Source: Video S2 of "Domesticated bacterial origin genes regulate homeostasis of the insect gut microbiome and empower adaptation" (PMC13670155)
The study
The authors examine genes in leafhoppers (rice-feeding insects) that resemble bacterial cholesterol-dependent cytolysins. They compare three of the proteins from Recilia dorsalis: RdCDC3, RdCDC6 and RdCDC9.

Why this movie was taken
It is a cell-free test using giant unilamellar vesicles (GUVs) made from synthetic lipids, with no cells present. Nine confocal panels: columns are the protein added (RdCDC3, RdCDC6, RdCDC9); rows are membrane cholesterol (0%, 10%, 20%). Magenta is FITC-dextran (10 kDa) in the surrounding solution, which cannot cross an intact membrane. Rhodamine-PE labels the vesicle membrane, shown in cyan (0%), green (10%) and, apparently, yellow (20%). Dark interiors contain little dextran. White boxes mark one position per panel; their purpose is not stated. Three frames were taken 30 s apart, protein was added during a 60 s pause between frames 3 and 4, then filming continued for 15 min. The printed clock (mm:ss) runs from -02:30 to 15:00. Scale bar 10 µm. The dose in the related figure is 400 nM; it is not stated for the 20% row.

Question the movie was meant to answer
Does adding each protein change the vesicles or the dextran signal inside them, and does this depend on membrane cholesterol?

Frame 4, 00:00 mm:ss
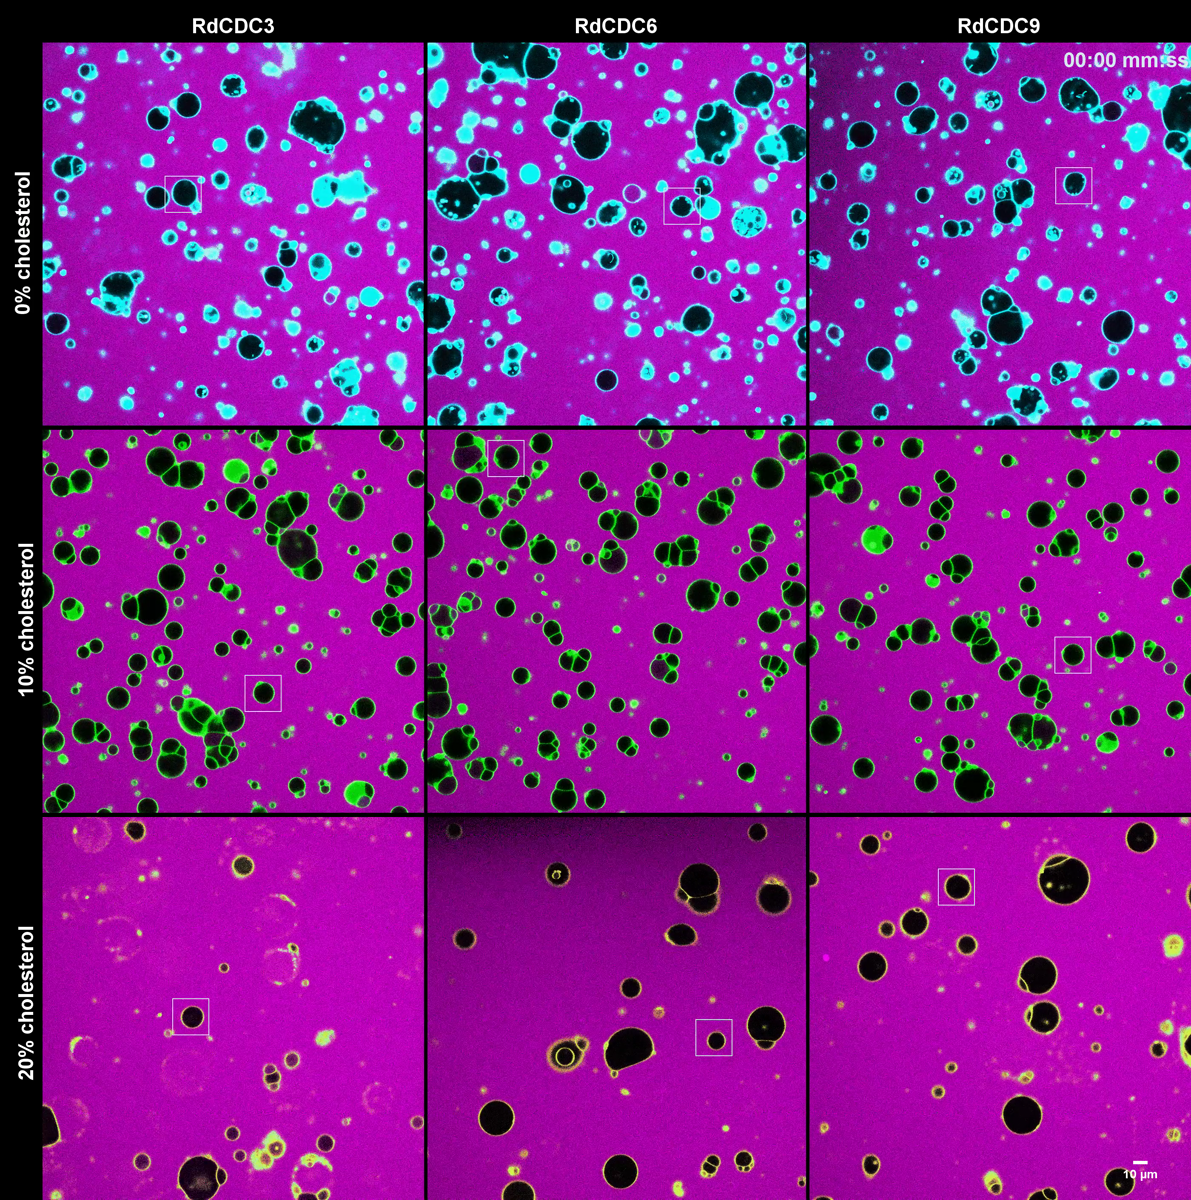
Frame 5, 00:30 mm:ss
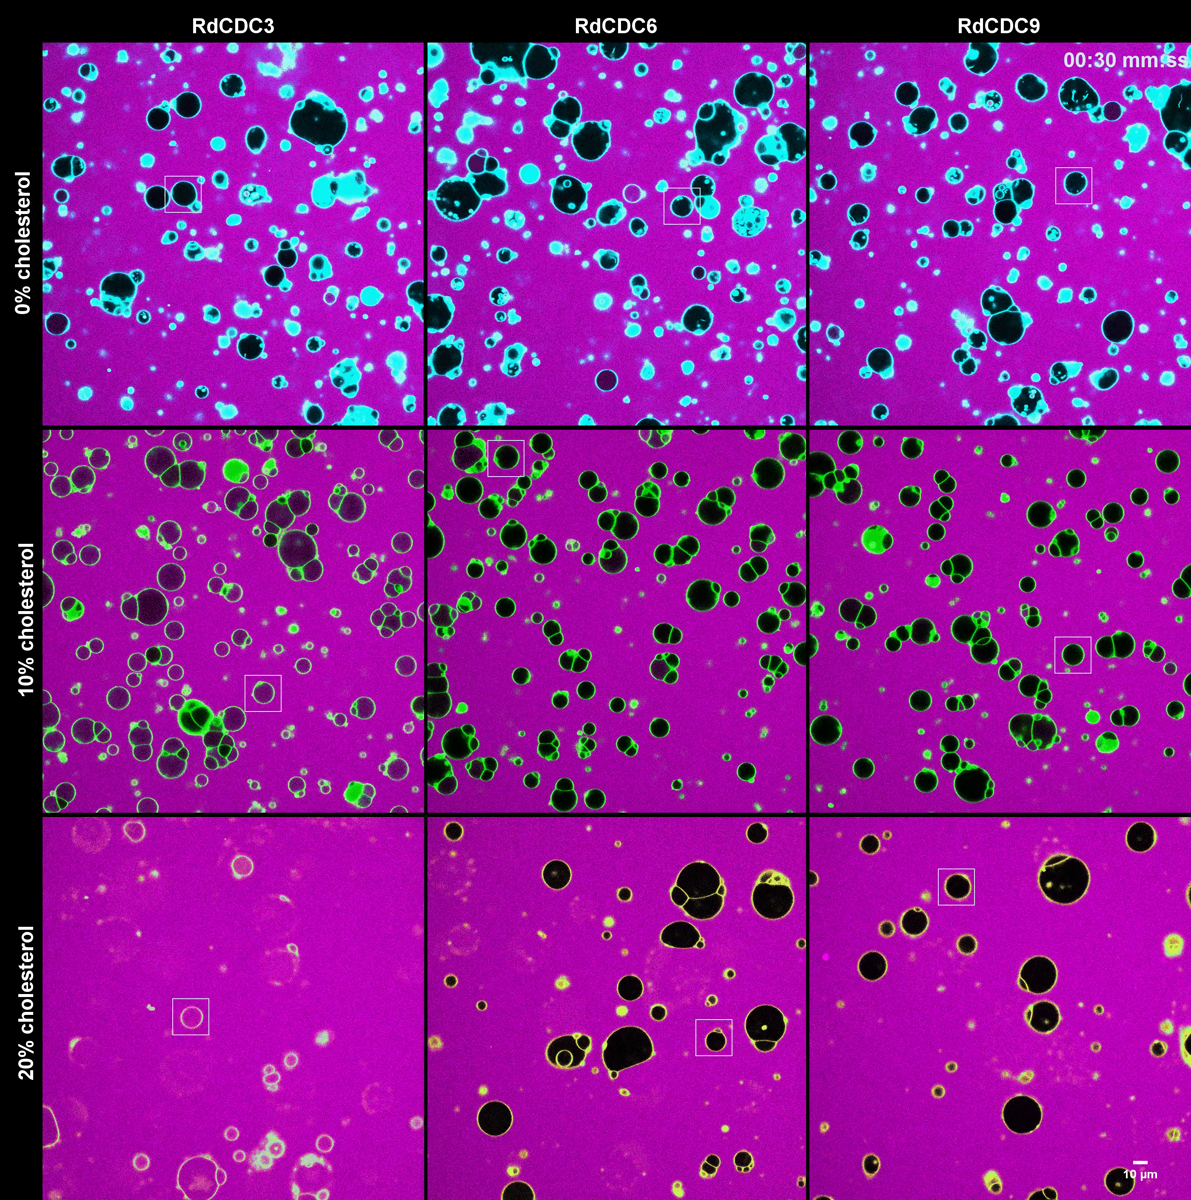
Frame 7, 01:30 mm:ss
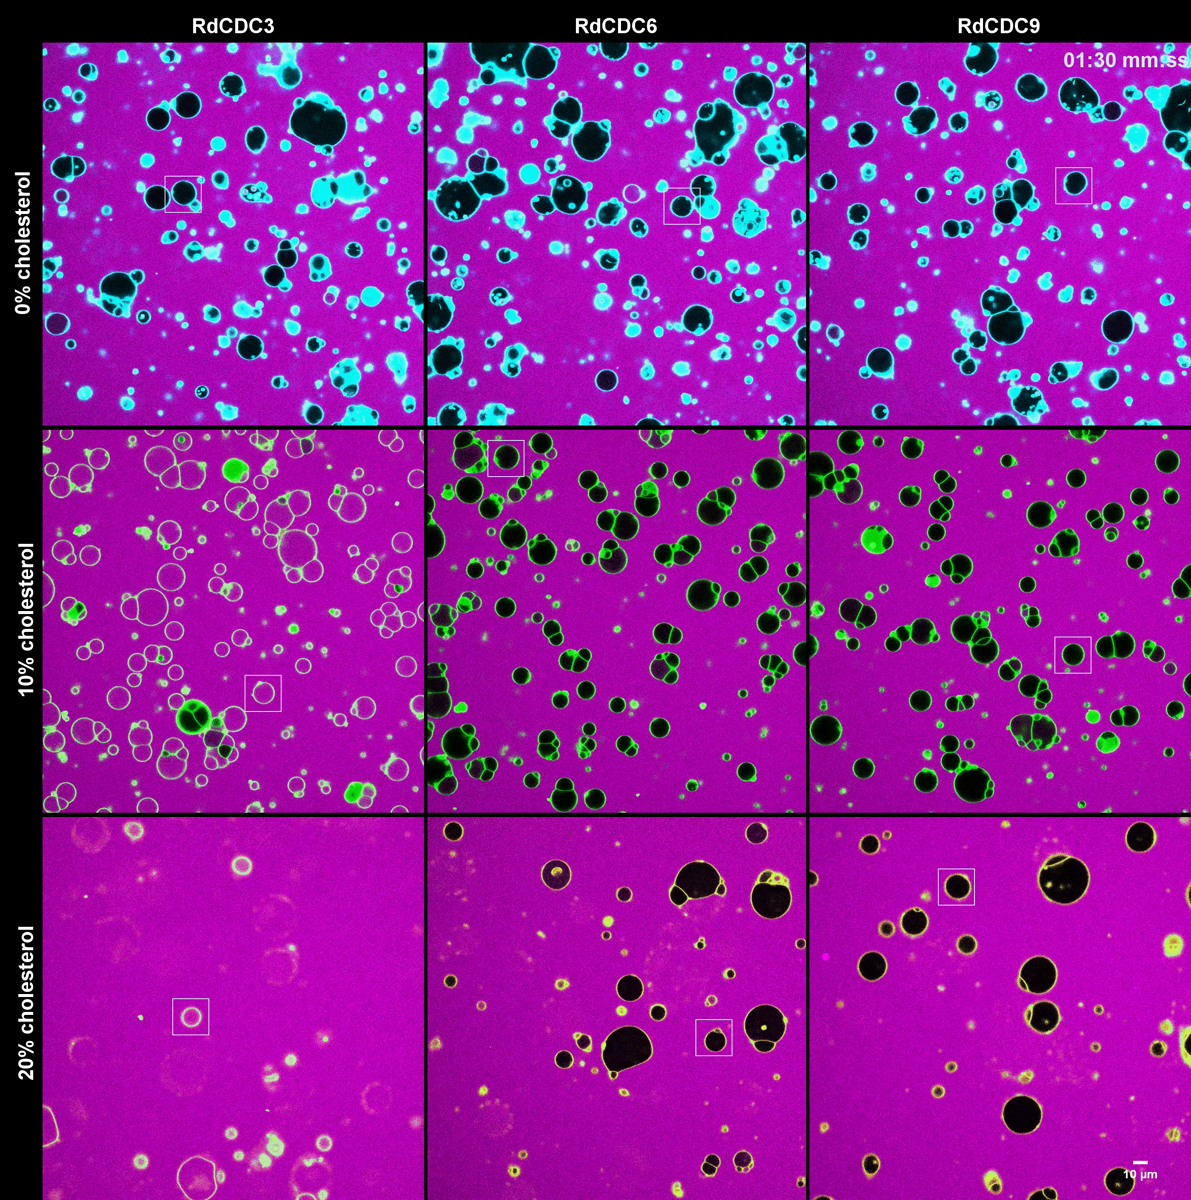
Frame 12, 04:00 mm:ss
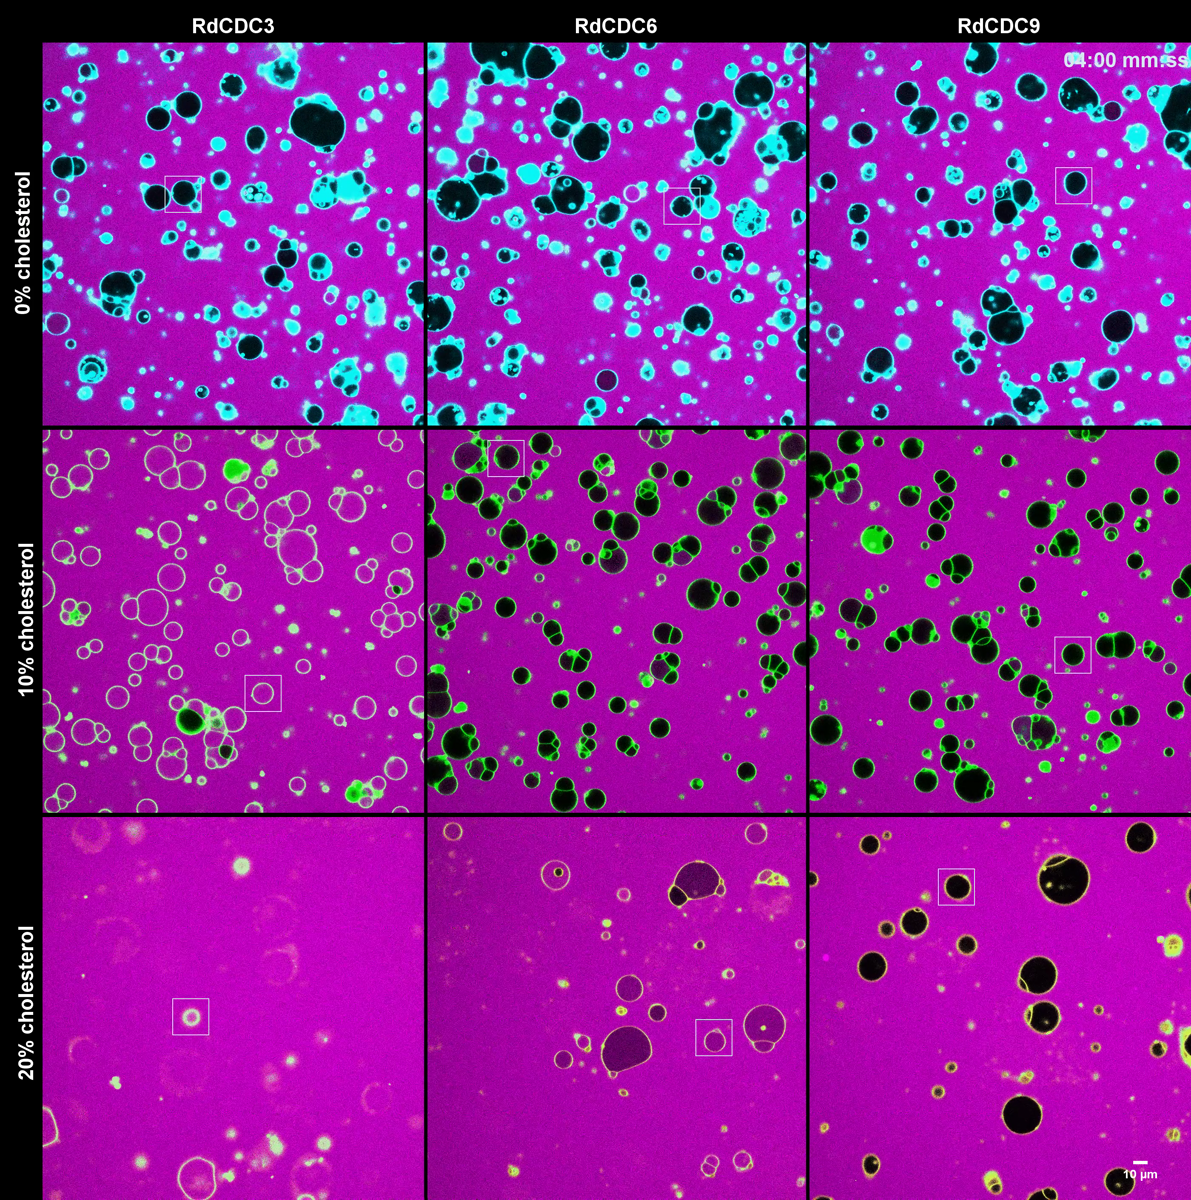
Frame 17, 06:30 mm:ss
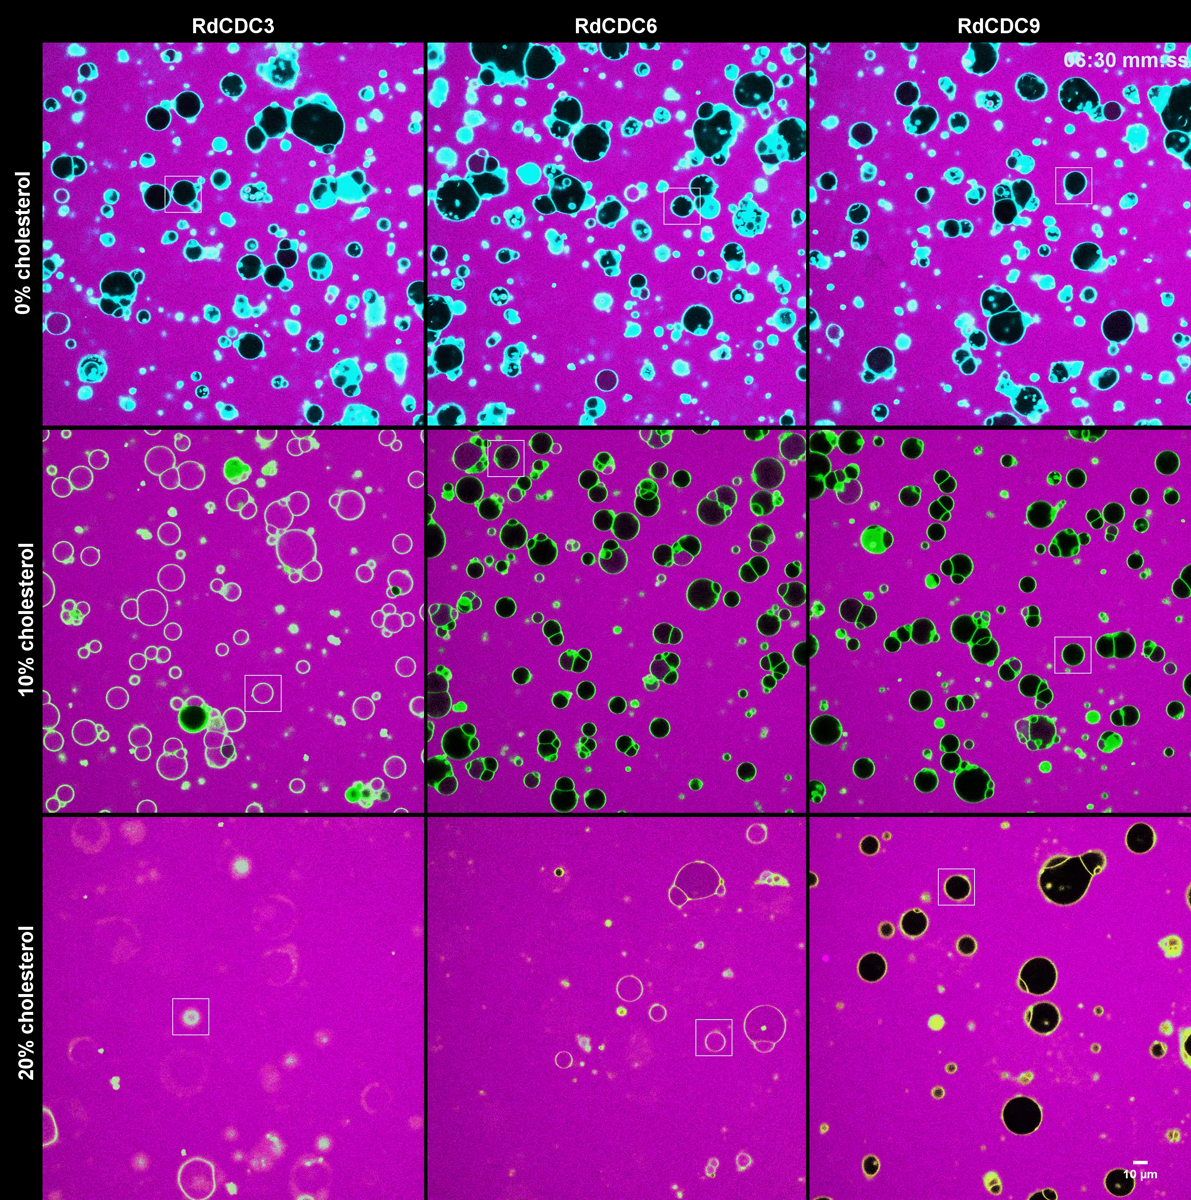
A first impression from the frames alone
RdCDC3 changes its mode of attack between 10% and 20% cholesterol: stable perforated vesicles versus ghosts and collapse. Seen: at 10%, nearly the whole population fills by about 01:30, yet most rhodamine-PE rings stay continuous for the next 13 min. At 20%, most large vesicles are already faint ghosts at 00:00, and the small survivors fill, then tighten or blur. Doubling cholesterol therefore changes the outcome as well as the speed. Established: listeriolysin O, a bacterial relative, also forms pores and destroys membrane on a large scale only at higher cholesterol (PMC4841516). Inference: beyond a threshold of inserted protein, pore formation may turn into lipid removal. A confound: the 20% fields hold far fewer vesicles, so protein per lipid may be higher there, and the 20% dose is not stated.

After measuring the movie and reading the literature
More cholesterol makes RdCDC3 burst vesicles
In this movie RdCDC3 made all 58 measured vesicles with 10% cholesterol leak without bursting, but burst 9 of 19 with 20% cholesterol at once, mostly larger ones; the authors already report this difference.

The tests that would settle the cause could not be run: the movie offers one field per condition, unmatched vesicle numbers, one optical plane and no dose series.

What is seen is clear. RdCDC3 perforates vesicles at both cholesterol levels but leaves different remains. At 10% cholesterol all 58 isolated vesicles filled with dextran while keeping their membrane ring. At 20%, 9 of 19 went from dark to full by the first frame after protein and lost most of the ring; 10 filled with the ring kept. Size does not explain it: among vesicles of at least 12 pixels radius, 6 of 8 lost the ring at 20% and none of 8 at 10%. None of 12 vesicles burst when RdCDC9 was added to 20% membranes. Ghosts and sharp rings share one image, so focus is not the reason.

Two parts of the description need narrowing. The 10% vesicles are not stable: they shrink and their rings brighten, which RdCDC6 and RdCDC9 at 10% barely cause. Videos S1 and S3 repeat this, with no ring loss among 63 and 58 vesicles. And the 20% population is mixed, with half first filling like those at 10% and contracting faster. Late fading is partly unreliable because the field darkens.

So cholesterol changes the outcome in these fields, but a switch from pores to lipid removal is untested. A modest hint that membrane state matters comes from RdCDC6 at 20%: it burst 9 of 19 vesicles in single steps, visible as ghost discs, while others took a median 3 minutes to half-fill. RdCDC3 at 10% took 0.5 minutes and burst none. Yet five of those bursts first appear in a disturbed frame, and the remaining 4 of 14 do not differ significantly from RdCDC9's 0 of 12 (p=0.10). Protein per lipid remains a live rival.

The paper already reports the finding: gradual deformation at 10%, simultaneous rupture of 48% of vesicles at 20%; my count is 47%. Its Figure S9 legend states 400 nM throughout. Figure images could not be opened.

The nearest opened study, on listeriolysin O, shows disruption rising with cholesterol and loss of large vesicles at 20%, but disruption already at 10% with few pores, so it does not support the proposed threshold. What is left as new is small: a size bias, and step bursts by RdCDC6.

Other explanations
1. Higher protein per lipid in the sparser 20% field; about 0.25 as main cause. For: summed r^2 of measured vesicles 2869 vs 4559, and uncounted 10% clumps widen the gap. Against: the RdCDC6 20% field has 4236 and still bursts, but clumps are uncounted there too, so this is weak.
2. One continuum of damage rather than two modes; about 0.3, overlapping with the best explanation. For: 10/19 at 20% fill with rim kept as at 10%, then contract. Against: no bursting among 58, 63 and 58 vesicles at 10% in three movies.
3. Larger vesicles at 20%; about 0.1 alone. For: bursting is size-biased. Against: 0/8 large 10% vesicles lose rim; only 8 per group.
4. Shock at addition or fragile batch; about 0.1. Against: 0/12 with RdCDC9. An osmotic load after pores open is not excluded.
5. Focus drift; about 0.05 for the bursts. Against: ghosts and sharp rings in the same frame; the large bottom vesicle narrows and brightens (edge-limited fit). It may explain part of the late blur.

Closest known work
PMC13670155 (source; main text opened in passages): the same result with a rupture percentage. What is left over: size bias and single-step RdCDC6 bursts.
PMC4841516 (opened): listeriolysin O on DOPC/cholesterol. Same: disruption rises with cholesterol (about 0, 300, 600, 1200 nm2/s at 0, 10, 20, 40%); GUVs larger than 3 um are drastically reduced at 20%; 70 kDa dextran enters early at 20% but only at 60 min at 10%. Differs: bacterial protein, acidic pH. It reports lineactant disruption already at 10% with few pores, so it supports cholesterol dependence but not a pores-first, removal-later switch. Loss of large GUVs there also weakens the novelty of a size bias.
PMC8757908 and PMC9040846 (not opened, abstracts): GUV rupture under electric field or tension as a function of cholesterol; no toxin.

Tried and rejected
First script failed on an import; first per-frame burst classifier returned nothing and was rerun with fewer frames. Whole-panel green mean was rejected as a membrane quantity: display scaling differs by row and frames 31-34 are shaded. Rim brightness times radius or radius squared at 10% gave 1.05 and 0.78, which cannot decide lipid loss. The RdCDC6 burst count was cut from 10 to 9 because one vesicle (r 7.1) filled gradually, and settled-frame bursts alone do not differ significantly from RdCDC9 (4/14 vs 0/12, p=0.10). The measurement does find negatives: RdCDC9 20% rim 1.02, radius 1.00.

